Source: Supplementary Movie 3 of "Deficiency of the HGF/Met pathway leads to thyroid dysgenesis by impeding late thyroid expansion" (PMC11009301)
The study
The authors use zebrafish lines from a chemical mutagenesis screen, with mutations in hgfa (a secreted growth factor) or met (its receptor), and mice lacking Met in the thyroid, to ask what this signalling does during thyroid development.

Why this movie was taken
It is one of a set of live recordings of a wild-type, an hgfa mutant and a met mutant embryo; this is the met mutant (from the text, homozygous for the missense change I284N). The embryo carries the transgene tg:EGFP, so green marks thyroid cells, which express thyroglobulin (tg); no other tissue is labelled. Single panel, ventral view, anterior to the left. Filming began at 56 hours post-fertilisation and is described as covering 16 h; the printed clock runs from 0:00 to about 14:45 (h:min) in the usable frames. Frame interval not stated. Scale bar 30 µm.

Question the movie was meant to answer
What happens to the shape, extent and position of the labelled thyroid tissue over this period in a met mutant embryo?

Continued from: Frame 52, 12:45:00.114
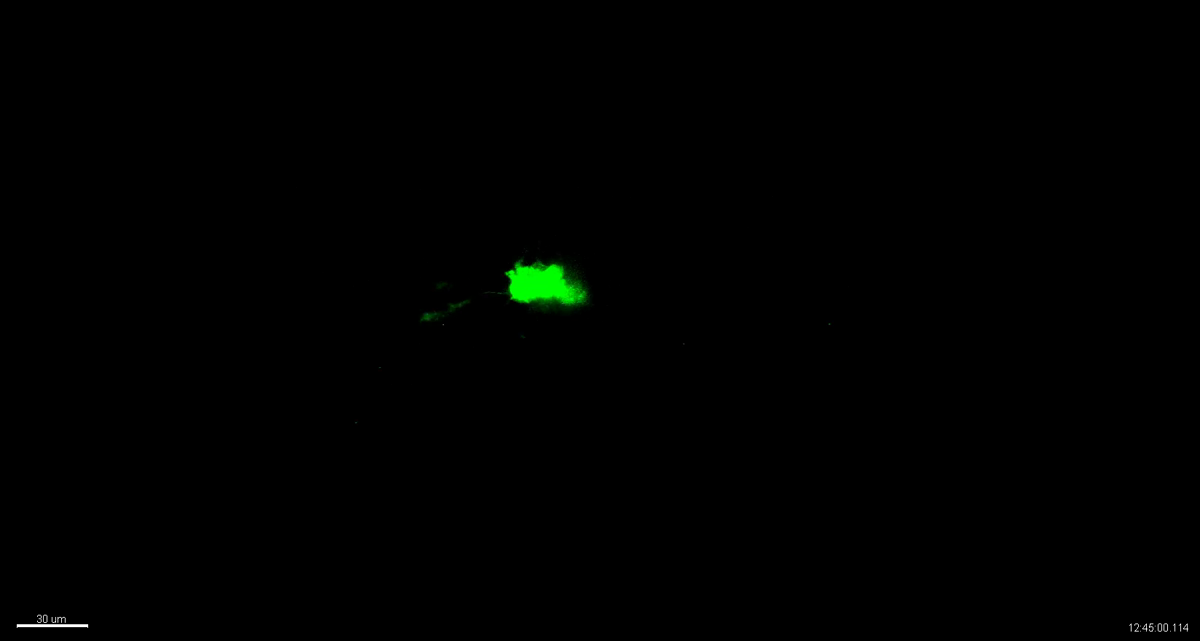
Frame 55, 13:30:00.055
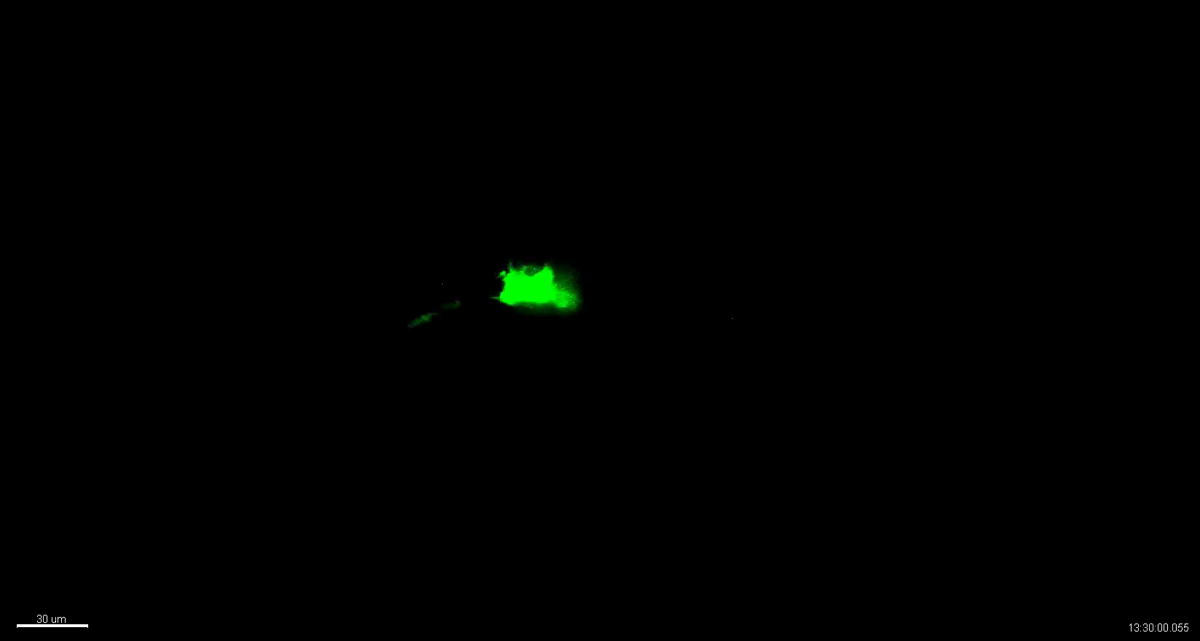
The thyroid primordium loses its long anterior thread and replaces it with short, changing protrusions, so this contact-like extension again does not lead to elongation. The thread is reduced to a faint remnant by 13:00 and gone by 13:15, and a new spike about 4 µm long appears nearby at 13:30. At the other anterior corner a beaded process extends roughly 5 µm by 13:00 and then shortens. Edge cells are probably cycling actin-rich extensions without securing enough adhesion or traction to bring cell bodies forward.

The densely tg:EGFP-positive mass stays about 24 µm long, and it shifts anteriorly by some 3 to 4 µm along with the dim posterior zone and the strand, so most of this movement is probably shared. The thread's loss leaves a clear gap to the strand, weakening the physical link I considered.

A concavity deepens along one flank, and by 13:30 a dim rim spans it. It could be a weakly labelled cell or a small cavity; without persistence it is not evidence of a lumen.

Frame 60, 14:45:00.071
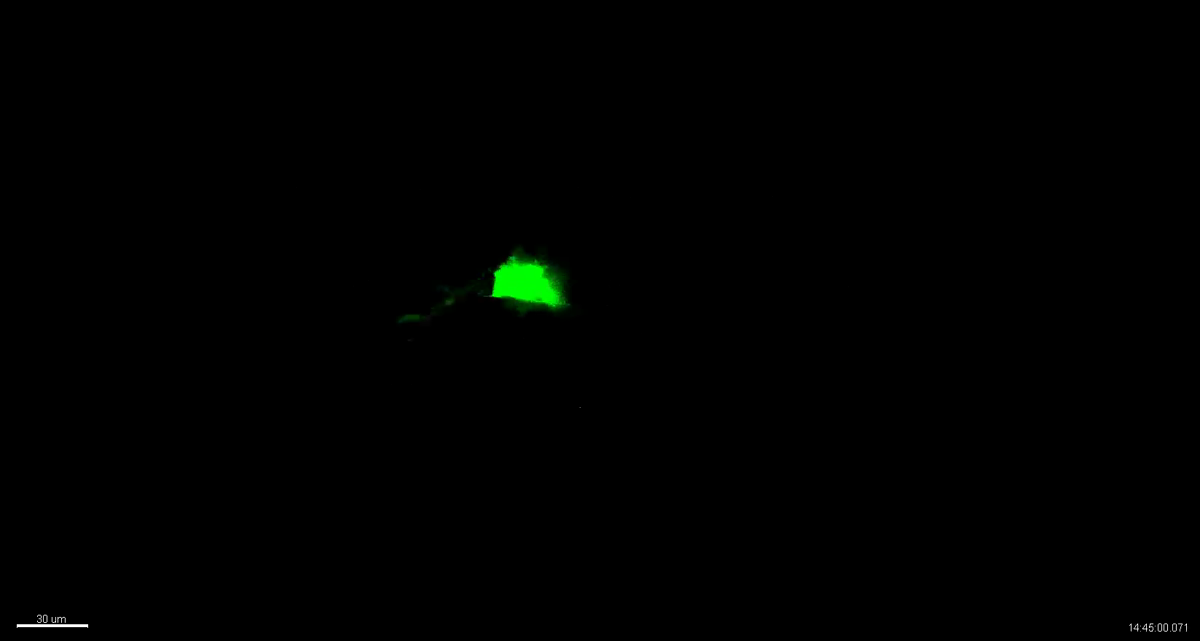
The thyroid primordium ends this interval as one cohesive cluster, still cycling fine protrusions without sending cell bodies forward. A tapered anterior process reaches about 10 µm at 14:00, is almost gone by 14:15, and only a short spike is present at 14:45. Edge cells probably extend and withdraw actin-rich processes without gaining lasting traction.

The dim posterior zone merges into the strongly tg:EGFP-positive mass, which now measures about 28 µm, while total extent shrinks from roughly 35 to 31 µm and the cluster widens by several micrometres. This suggests repacking, reporter gain or a focus change rather than elongation. The flank concavity fills and its rim disappears, so no lumen is established.

The strand reads more strongly near the cluster from 14:30, nearly bridging the gap, but no cells enter it; its far end shifts anteriorly by about 4 µm, much as the cluster does, favouring shared movement.

Differentiation and protrusive activity thus persist with impaired Met, while sustained extension does not follow. In the study's wild-type recording, by contrast, the thyroid tissue at the same clock time is about 90 µm long and has opened into a ring with long posterior arms, so failure to spread fits a loss of Met function, though it rests on one embryo of each kind.

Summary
Thyroid follicle cells switch on thyroglobulin as they differentiate. Hgf acting through Met can, in other tissues, promote motility and loosen cell contacts. In this met mutant, the thyroid cells begin at 0:00 as a dim tg:EGFP-positive cluster about 15 µm across. By 2:30 it measures about 22 by 16 µm, and by 7:45 about 29 by 15 µm. The anterior side advances while the posterior edge stays nearly fixed. Reporter accumulates throughout, so part of this growth may be dim cells becoming detectable.

From about 8:15 the edge cells repeatedly extend and withdraw fine processes, with a taper at 8:30, a thread lasting from 11:45 to 12:45 and another process at 14:00, but no cell body visibly follows. After 9:30 the dense mass stays mostly between 24 and 31 µm long and shifts anteriorly. At 14:45 it is one cohesive cluster of about 28 µm, and it is still compact in the file's last frames, to 17:00. A faint anterior strand, detectable from 4:45, persists without being populated by cells from the cluster; its apparent fading and return largely follow the file's compression.

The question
The thyroid tissue stays compact. For shape, it changes from a rounded cluster (0:00) to a tapered one (3:45), then an angular one (11:30, 14:45), and no separate follicle or lumen is established. For extent, its detectable length roughly doubles by 7:45, then shows no sustained increase. In the wild-type recording, the thyroid grows from about 30 to 90 µm by 14:45, sends two arms posteriorly and joins them into a ring. The hgfa mutant, like this one, remains a compact mass, about 34 µm long at the same time. Loss of the receptor or of its ligand thus goes with failure to spread, while tg expression continues; one embryo of each is shown.

For position, the anterior margin lies nearly 40 µm farther anterior by 14:45. Between 9:30 and 14:45 it moves about 18 µm and the strand's far end about 16 µm, so much of this later shift is probably shared. Anterior displacement alone is not the defect, since the wild-type anterior end also moves forward, by nearly 50 µm; what the mutant lacks is the posterior extension and opening of the tissue. True migration cannot be judged without landmarks.

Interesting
First, edge cells make protrusions that fail to bring cell bodies forward. Wild-type cells also carry thin processes, but there the tissue spreads, so Met may be needed for loosening contacts, adhesion or traction rather than for protrusion itself. The cycling is well supported (8:15 to 14:45); its cause is a guess, and the hgfa mutant cluster keeps a smoother outline for most of its recording, so the protrusions may differ between embryos. Membrane and actin reporters in wild-type and mutant thyroid cells would test it.

Second, the anterior strand keeps much the same course, sometimes nearly meeting the cluster. Similar faint patches lie well away from the thyroid in the wild-type and hgfa mutant recordings, so weakly fluorescent neighbouring or vessel-associated tissue is more likely than a thyroid outgrowth. I am confident that it persists, not of its identity. Between 6:00 and 9:30 its far end moves about 15 µm anteriorly while the cluster's posterior edge stays put, so surrounding tissue may then be moving past the thyroid. Imaging with a vessel reporter, a non-transgenic control and photoconversion of thyroid cells would separate these.

Third, the cluster becomes angular, with concave or straight faces between corners. The corners may be anchored under tension, or neighbouring tissue may confine the cells. My confidence is low, because signal saturation hides cell borders and turning could alter the outline. Laser cuts at the corners, with labelled matrix and vessels, would test it.

